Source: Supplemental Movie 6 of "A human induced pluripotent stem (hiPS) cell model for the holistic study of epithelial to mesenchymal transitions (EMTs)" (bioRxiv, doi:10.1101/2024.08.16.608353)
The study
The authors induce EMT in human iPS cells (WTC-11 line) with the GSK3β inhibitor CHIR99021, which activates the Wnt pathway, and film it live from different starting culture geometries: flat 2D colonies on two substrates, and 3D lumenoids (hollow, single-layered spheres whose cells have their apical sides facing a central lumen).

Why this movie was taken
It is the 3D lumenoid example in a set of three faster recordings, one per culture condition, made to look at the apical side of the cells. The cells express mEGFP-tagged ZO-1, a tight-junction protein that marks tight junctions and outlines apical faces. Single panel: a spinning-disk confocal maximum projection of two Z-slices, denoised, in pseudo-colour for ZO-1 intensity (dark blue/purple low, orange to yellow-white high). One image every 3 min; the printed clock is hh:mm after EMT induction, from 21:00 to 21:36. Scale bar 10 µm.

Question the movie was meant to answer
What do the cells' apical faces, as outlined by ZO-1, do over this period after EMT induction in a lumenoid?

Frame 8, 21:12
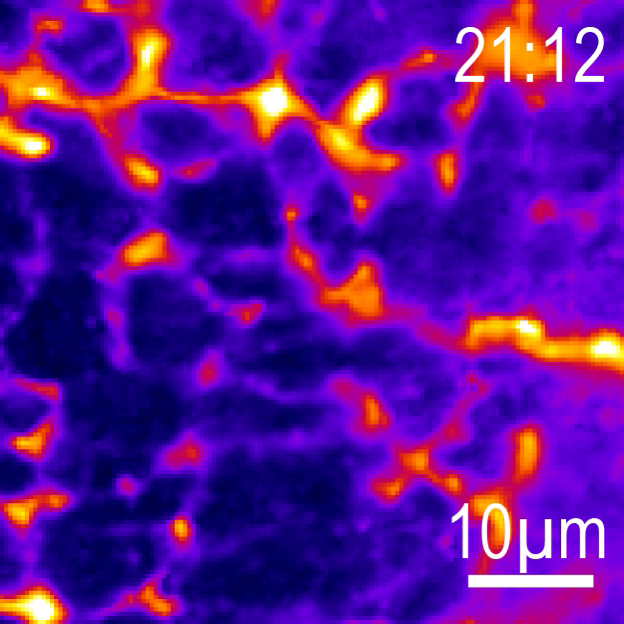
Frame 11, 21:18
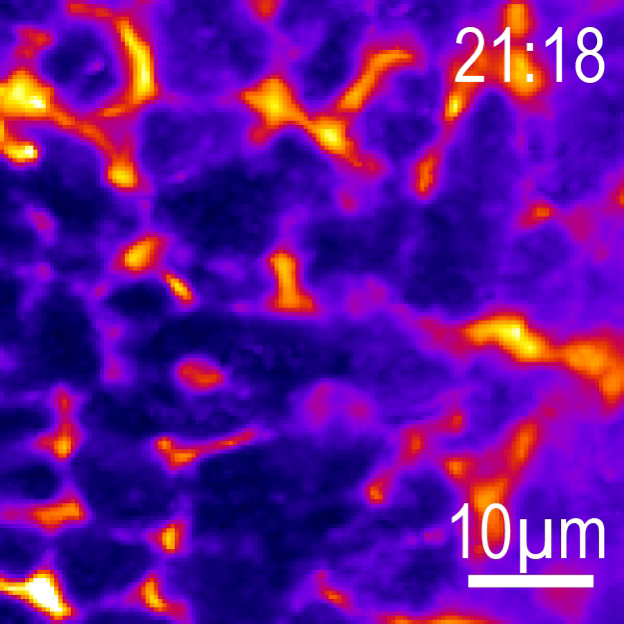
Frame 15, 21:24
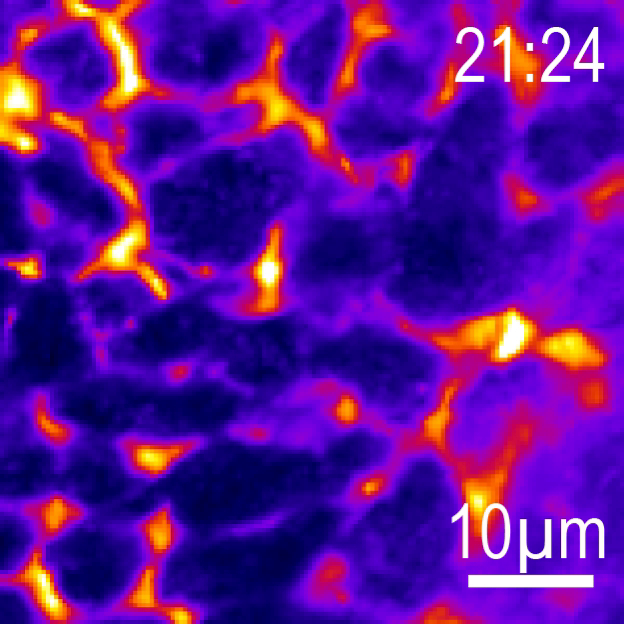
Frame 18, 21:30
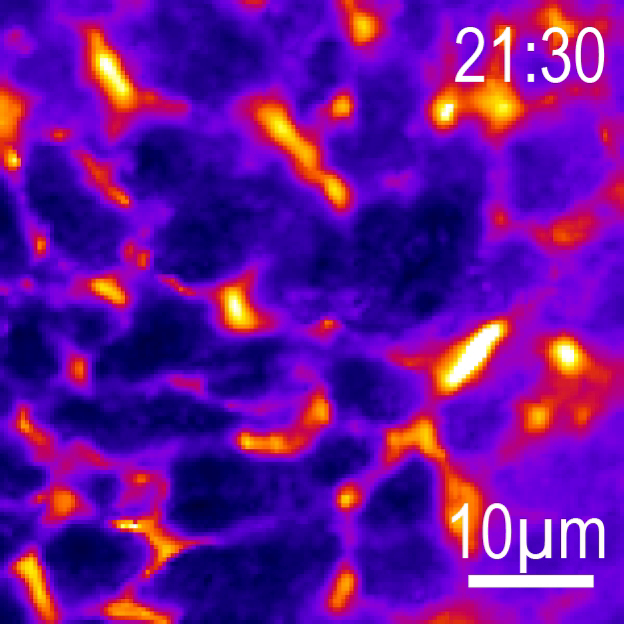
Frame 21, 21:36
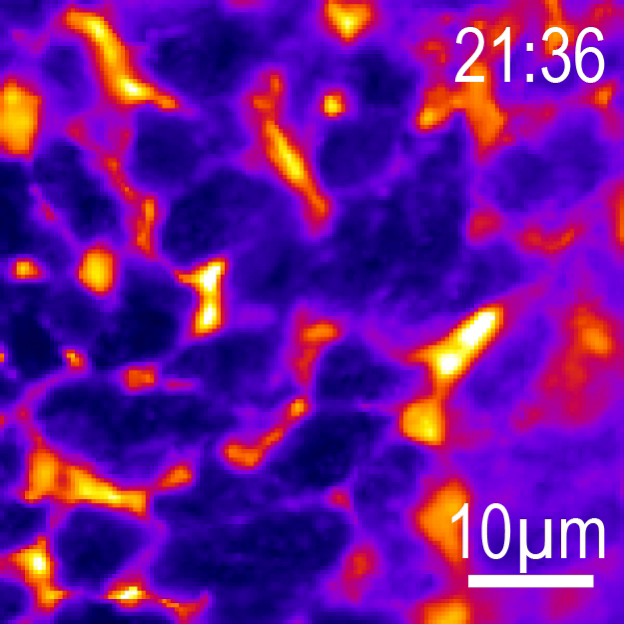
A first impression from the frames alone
A small apical face is replaced by a broad ZO-1 wedge within about 6-9 min while the face beside it keeps its outline. Seen: the outlined face is open at 21:27, a faint loop with raised ZO-1 inside at 21:30, a patch plus node at 21:33 and a continuous wedge about 9 µm long at 21:36. The lower-corner face next to it stays open, so a uniform focus shift is a poor sole explanation. Inference: the cell constricted its apex and its perimeter ZO-1 piled up into a sealed scar, which would let a cell leave the sheet without opening the barrier. Alternatively, the upper border was lost and ZO-1 gathered on the lower one. The order, with interior signal rising before the outline is lost, is not explained by the background.

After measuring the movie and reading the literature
Small cell face gives way to ZO-1 bar
In one hollow ball of human stem cells undergoing EMT, one small ZO-1-outlined face disappears within about 6-9 minutes and a thick ZO-1 bar appears beside a face that stays open, but this single event cannot be told apart as a cell closing its apex, a border fading on one side, or a border tilting out of view.

Not tested first: nothing in this movie shows whether the cell left the sheet or whether the barrier stayed closed. There is no membrane marker, full-depth stack or uninduced control. The finding is one event in one lumenoid.

Cells in EMT are thought to leave the epithelium by drawing in the apical face. The first reader saw such a closure near the lower left corner, ending in a sealed ZO-1 scar. The sequence is real at the level of the images, though it spans only four of the 13 distinct time points. A small face is open at 21:27, gains ZO-1 inside at 21:30, is a shallow pocket at 21:33 and is gone at 21:36, where a bar about 10 µm long lies. The bright object grows from 7.4 to 27.4 µm2 and the face below stays at 53-73 µm2. The paper's Fig. 7D has a later panel, 21:39, with the bar still present.

What caused it is open. The signal separating the face from its upper and right neighbours goes 30, 27, 3; from the lower face, 17, 19, 37. So at 21:33 there is no closed ring. A fall this complete occurred in 6 of 207 borders tracked over one step, three of them in this same step. Measurements also speak against a pure border loss. The upper ridge itself fell only from 51 to 35, an ordinary change (28 of 207 borders fell by 15 or more), and the face interior rose from 24 to 32, as a filling, constricting apex would. The face was poorly outlined before 21:27 (barriers 8-21), so its earlier history is uncertain. I could not complete the same test on the closures the authors marked, so I do not know that true closures look different.

ZO-1 piling up is not shown: the total in a following window rises 1.28-fold, inside the middle range of 250 other windows. What is seen is coalescence, in denoised display units.

I slightly prefer one-sided rearrangement (45%) to constriction with delamination (40%); local tilt or focus alone has 15%. A uniform focus change is unlikely because the face below stays and dark basins do not collapse.

The paper already reports face closure in all three cultures and outlines two other faces in this recording. Fig. S6 gives only whole-culture ZO-1 by height. The nearest opened paper follows ZO-1-GFP at the mouse primitive streak and describes asynchronous shrinkage of one cell's junctions. This event is best filed as another, unmarked face loss of the reported kind, with no established novelty.

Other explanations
1. Apical constriction and delamination (about 40%). For: the paper reports it at this stage and marks two other faces closing in the same recording; the left part narrows and the interior fills; the bar persists at 21:39 in Fig. 7D. Against: no closed border around the last opening; no evidence on the cell body.
2. Local tilt, focus or denoising alone (about 15%). For: two slices of a curved moving wall; borders sharpen only at 21:27; three of six abrupt border losses in the movie share the 21:30-21:33 step; Cellpose denoising. Against: the lower face persists; the number of dark basins does not collapse at 21:33 (20, 23, 19 at depth 5 for 21:30, 21:33, 21:36).
3. Bleaching, saturation, splices: rejected. Mean 55.8-62.4, under 0.5% of measured pixels above 250; repeated frames account for the frozen steps.

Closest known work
PMC10171865 (opened in passages), nearest: ZO-1-GFP live imaging at the mouse primitive streak. Same: cells lose apical area and ingress, with junctions of one cell shrinking asynchronously. Differs: mouse embryo, pulsed closure, many tracked cells, membrane reporter; no ZO-1 bar on one border in the passages read.
PMC5653239 (opened in passages): chick/mouse neurons delaminate by actomyosin constriction and abscission; the passages concern actin, microtubules and the centrosome, not ZO-1.
PMC7108746 (search opening only): stepwise delamination in the spinal cord with loss of apical polarity proteins.
Left as new: at most one unmarked event whose last visible opening is bordered on one side. Seven searches found no match, but they cover titles and abstracts only.

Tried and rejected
ZO-1 gain against 250 tracked windows: not exceptional. Barrier test at three smoothings: same result, and it detects the border at 21:27 and 21:30. Null for border loss: 6 of 207 in this movie, 18 of 242 in Movie 5; absolute ridge falls of this size are common, 28 of 207. The null pairs are not independent and use automatic tracking. Global focus loss at 21:33: no collapse of basin counts. Same test on the paper's own marked closures: not completed, because their positions could not be placed reliably; without it, I cannot say that true closures keep a full border to the end. Movies 1-3 show nuclei and collagen IV, not ZO-1, and were not opened.

